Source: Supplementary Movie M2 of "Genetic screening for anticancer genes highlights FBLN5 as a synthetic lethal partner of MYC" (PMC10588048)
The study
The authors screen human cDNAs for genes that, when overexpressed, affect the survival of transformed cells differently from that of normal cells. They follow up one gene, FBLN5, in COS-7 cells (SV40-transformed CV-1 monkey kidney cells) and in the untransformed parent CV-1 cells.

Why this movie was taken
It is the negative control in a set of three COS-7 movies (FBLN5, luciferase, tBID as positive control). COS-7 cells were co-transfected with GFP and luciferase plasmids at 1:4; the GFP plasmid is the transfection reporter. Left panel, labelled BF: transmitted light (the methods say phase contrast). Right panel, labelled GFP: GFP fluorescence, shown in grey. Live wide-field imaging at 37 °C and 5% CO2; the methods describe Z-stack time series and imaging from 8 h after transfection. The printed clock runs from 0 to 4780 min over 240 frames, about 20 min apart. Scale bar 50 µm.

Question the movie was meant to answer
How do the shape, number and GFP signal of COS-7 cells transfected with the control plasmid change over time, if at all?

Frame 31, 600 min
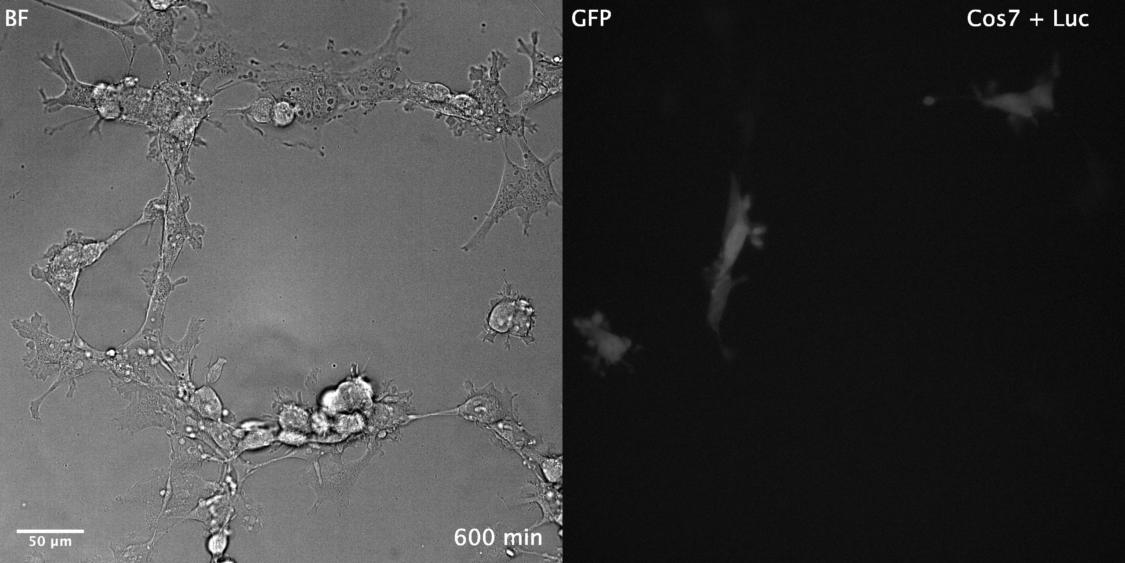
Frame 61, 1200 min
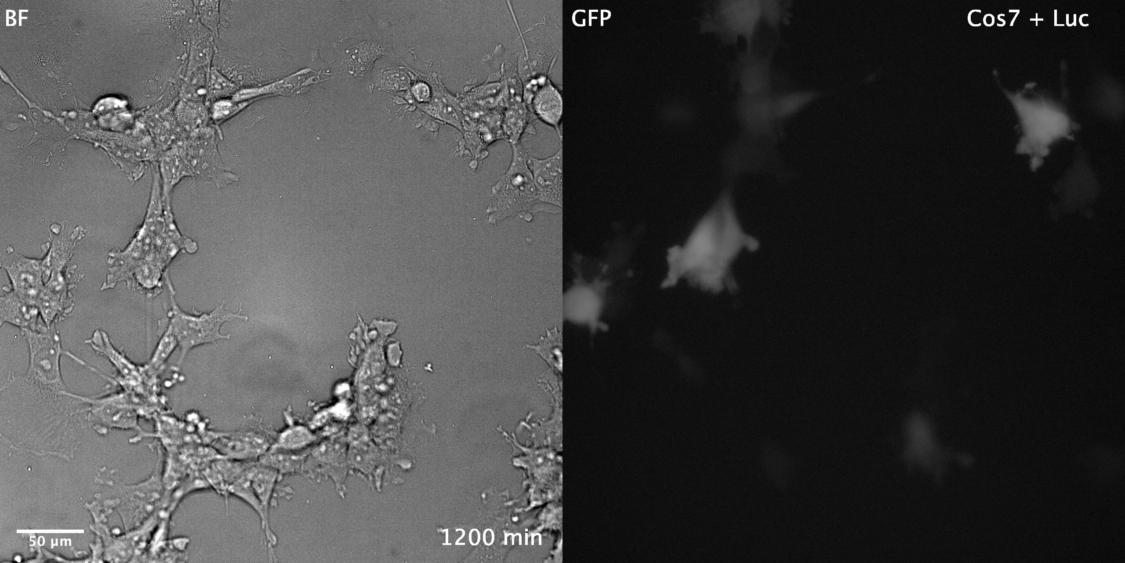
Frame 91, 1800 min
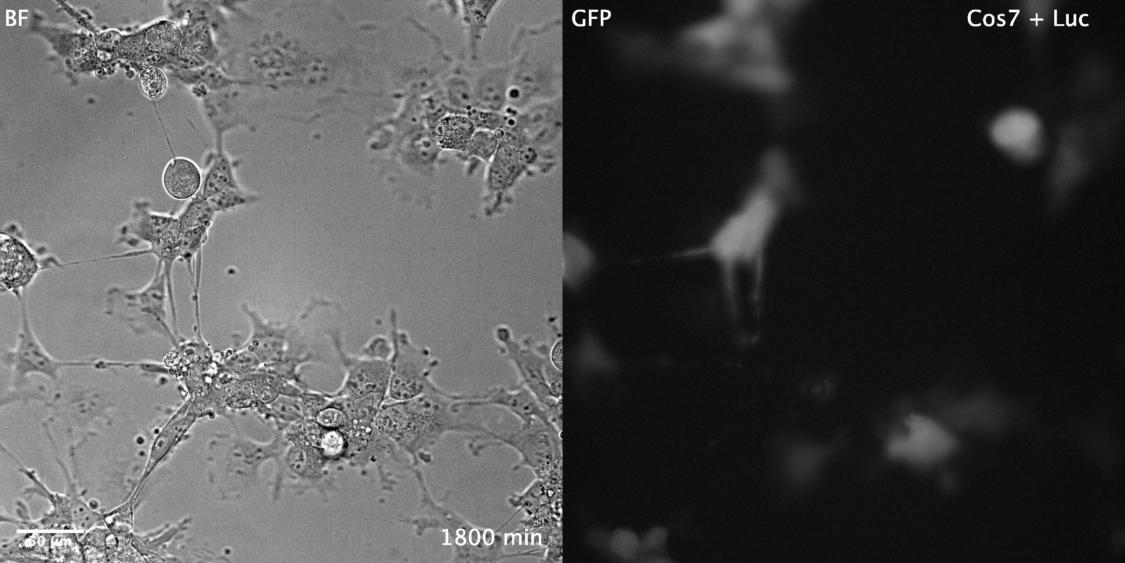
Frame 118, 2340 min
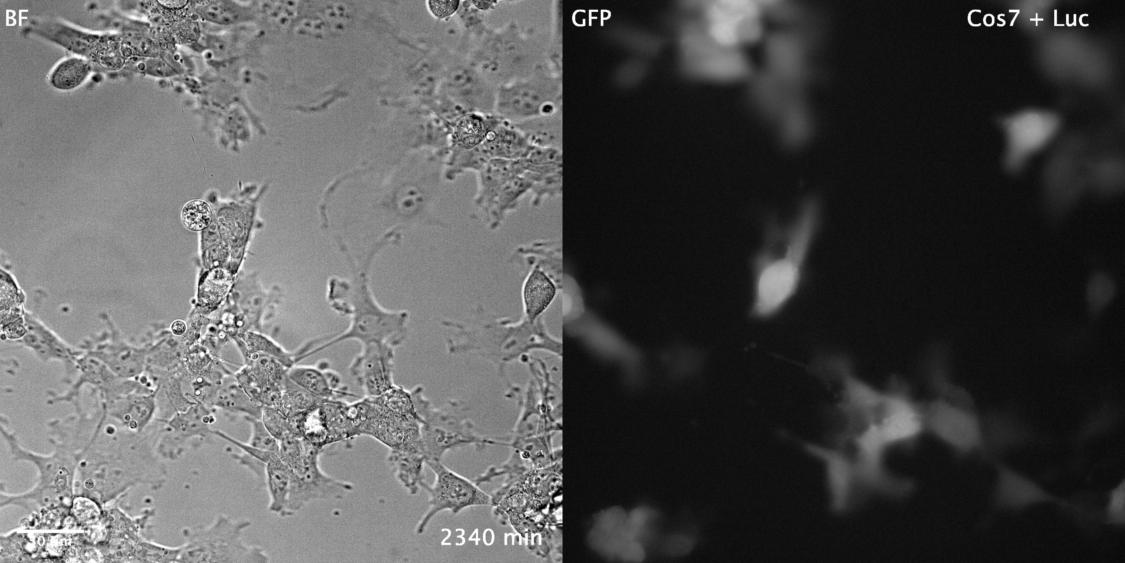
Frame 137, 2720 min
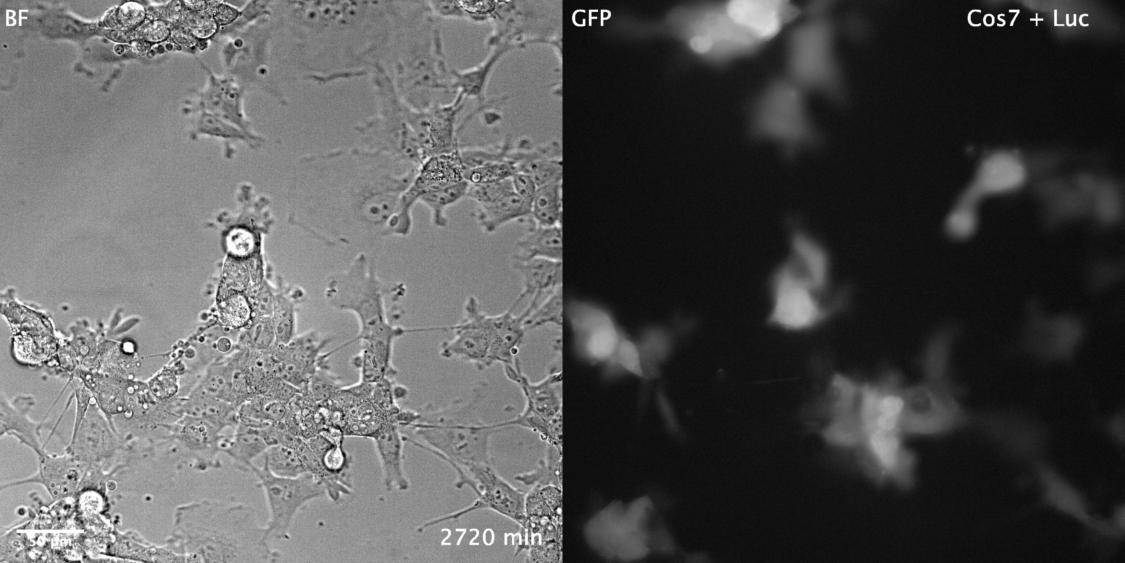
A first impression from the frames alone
The earliest, brightest expressers are not clearly seen to divide, while dimmer cells divide repeatedly. Seen: the chain, left-edge and upper-right expressers are among the first to show GFP and become bright, but no unambiguous division was identified in them over most of 80 h; they become compact, and the upper-right one breaks up near 4200 min. Dimmer expressers and cells without clear GFP round up and become pairs, and one apparent lineage divides at 2100 and 2880 min. Inference: high plasmid load or expression may slow the cycle, weaken adhesion or eventually kill, even with a control gene. The alternative is that GFP stays concentrated precisely because these cells do not divide, so non-dividing is the cause of brightness rather than the result. This baseline affects how a GFP-gated survival assay should be read.

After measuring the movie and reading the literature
Three early GFP cells never seen dividing
In the control movie, none of the three GFP objects that lit up first was seen to divide while it could be followed, whereas nineteen divisions were checked in dimmer or unlit neighbours; three objects in one field are too few to say why.

The first reader thought the earliest, brightest GFP cells in the control movie did not divide. The test this needs, tracking every GFP cell and relating division to brightness, was not done; what follows is a narrower check of three objects.

None of the three was seen to round up and split: the chain object over about 50 h, the upper-right object over 67 h, the left-edge cell over 28 h before it left the field. The same kind of crop shows division plainly elsewhere: 19 checked events, 12 in GFP-positive cells, all dimmer than the chain and upper-right objects at the same frame. The upper-right object later breaks into beads at 4240-4400 min, which is death.

Several measurements cut the other way. The three are the brightest only to about frame 100; a top cluster and a lower-right spot later exceed them, and I did not track those for division. The upper-right object begins as two GFP bodies that become one outline, so it may be overlapping or fused cells. During the first 20 h the three passed through display levels at which other cells later divided. The supposed dim lineage dividing twice is probably two different cells.

Is zero surprising? For all 145 object-hours the chance of zero is 0.27 to 0.015 depending on the assumed rate; without the ambiguous upper-right object it is about 0.50 to 0.10. Two of the rates rest on cell numbers judged by eye, and the objects were picked after the fact. This is suggestive at best.

What is seen is an early difference in expression: by frame 27 the chain is far above its neighbours, on a display the supplement says is log10. Dilution by division therefore cannot alone have set the ranking. Whether load slowed the cycle, slow or large cells took up more plasmid, or light harmed bright cells is untested.

The paper uses these movies for death morphology and counts GFP cells at 48 h, about 10% dead with luciferase; I found no report of division. The nearest known work found lower viability with more fluorescent-protein plasmid in an SV40-immortalised line, yet called the plasmids non-toxic (PMC3597265). A study of plasmid-rich HEK293T cells points both ways: possible arrest in suspension, continued cycling terms in adherent cells (PMC12586574).

Verdict: an ordinary, plausible pattern in one field; real as a description of three objects, unproven as a rule.

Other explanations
1. Chance plus after-the-fact choice of three: not excluded (chance of zero 0.015-0.50 above); about 0.3.
2. Cells already slow or large take up more plasmid, so brightness and non-division share a cause: untested; about 0.15.
3. Reverse cause, no division so no dilution: adds to late brightness, but the ranking is present by frame 27; as sole cause about 0.1.
4. Missed division: chain after 160 and left-edge after 95 are excluded from the count; upper-right at frames 36-60 and left-edge were sampled mainly every third frame. Rounding plus pairing usually spans several frames in the checked events, so a miss is unlikely but possible; about 0.1.
5. Light damage sensitised by GFP (488 nm, 10 mW, 50 ms): dim GFP cells divide in the same light; bright ones untested; about 0.05 as sole cause.
6. Fusion or overlap in the upper-right object: nuclei not resolved; applies to 1 of 3.
7. Thickness: dividing cells were measured when rounded and were still dimmer (19 of 19), so thickness alone does not make the ranking.

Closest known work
Nearest, PMC3597265 (opened): SV40-T-immortalised MH7A cells given 0.1 ug fluorescent-protein plasmid were 22% more viable at 72 h than with 0.8 ug. Same: more plasmid, fewer viable cells. Differs: bulk WST-8, no tracking; its authors conclude the plasmids are not toxic, which counts against a general load effect.
PMC5775383 (opened): single CHO-S cells tracked 62 h after GFP lipoplex transfection; a high-producer subset is larger and linked to G2/M; episomal DNA is lost over divisions. Differs: suspension cells in agarose; no division rate by brightness in the passages read.
PMC12586574 (opened): triple-transfected HEK293T; a high-plasmid suspension lineage ends with negative cell-cycle regulation, but the high-plasmid adherent lineage shows cycling M and G1/S terms, which goes against arrest. AAV genes are themselves cycle-active.
PMC7492461 (opened): transient genes compete for host resources in mammalian cells; the slower growth it mentions is bacterial.
Abstracts only: PMC7077178, PMC11082406 (T antigen replicates SV40-origin plasmids), PMC8099865 (co-transfection resource competition).
Left as new: only the single-cell description in COS-7, 0 of 3 early objects against 19 checked divisions elsewhere.

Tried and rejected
One dim lineage dividing twice: not supported; the second division is a neighbour's.
'Brightest' throughout: rejected after about frame 100.
Left-edge cell followed to the end: rejected; it leaves the field.
Chain vacuolated body at frames 15-20 and compaction at 97-103 as division: no daughters seen.
Log-scale calibration from mother and daughter peaks: too noisy.
Candidates T, U and V: not clear divisions, excluded.
FBLN5 and tBID as replicates: unsuitable, the test genes kill.
Full division-rate model: not run; crowding and defocus prevent reliable tracking of all GFP cells.

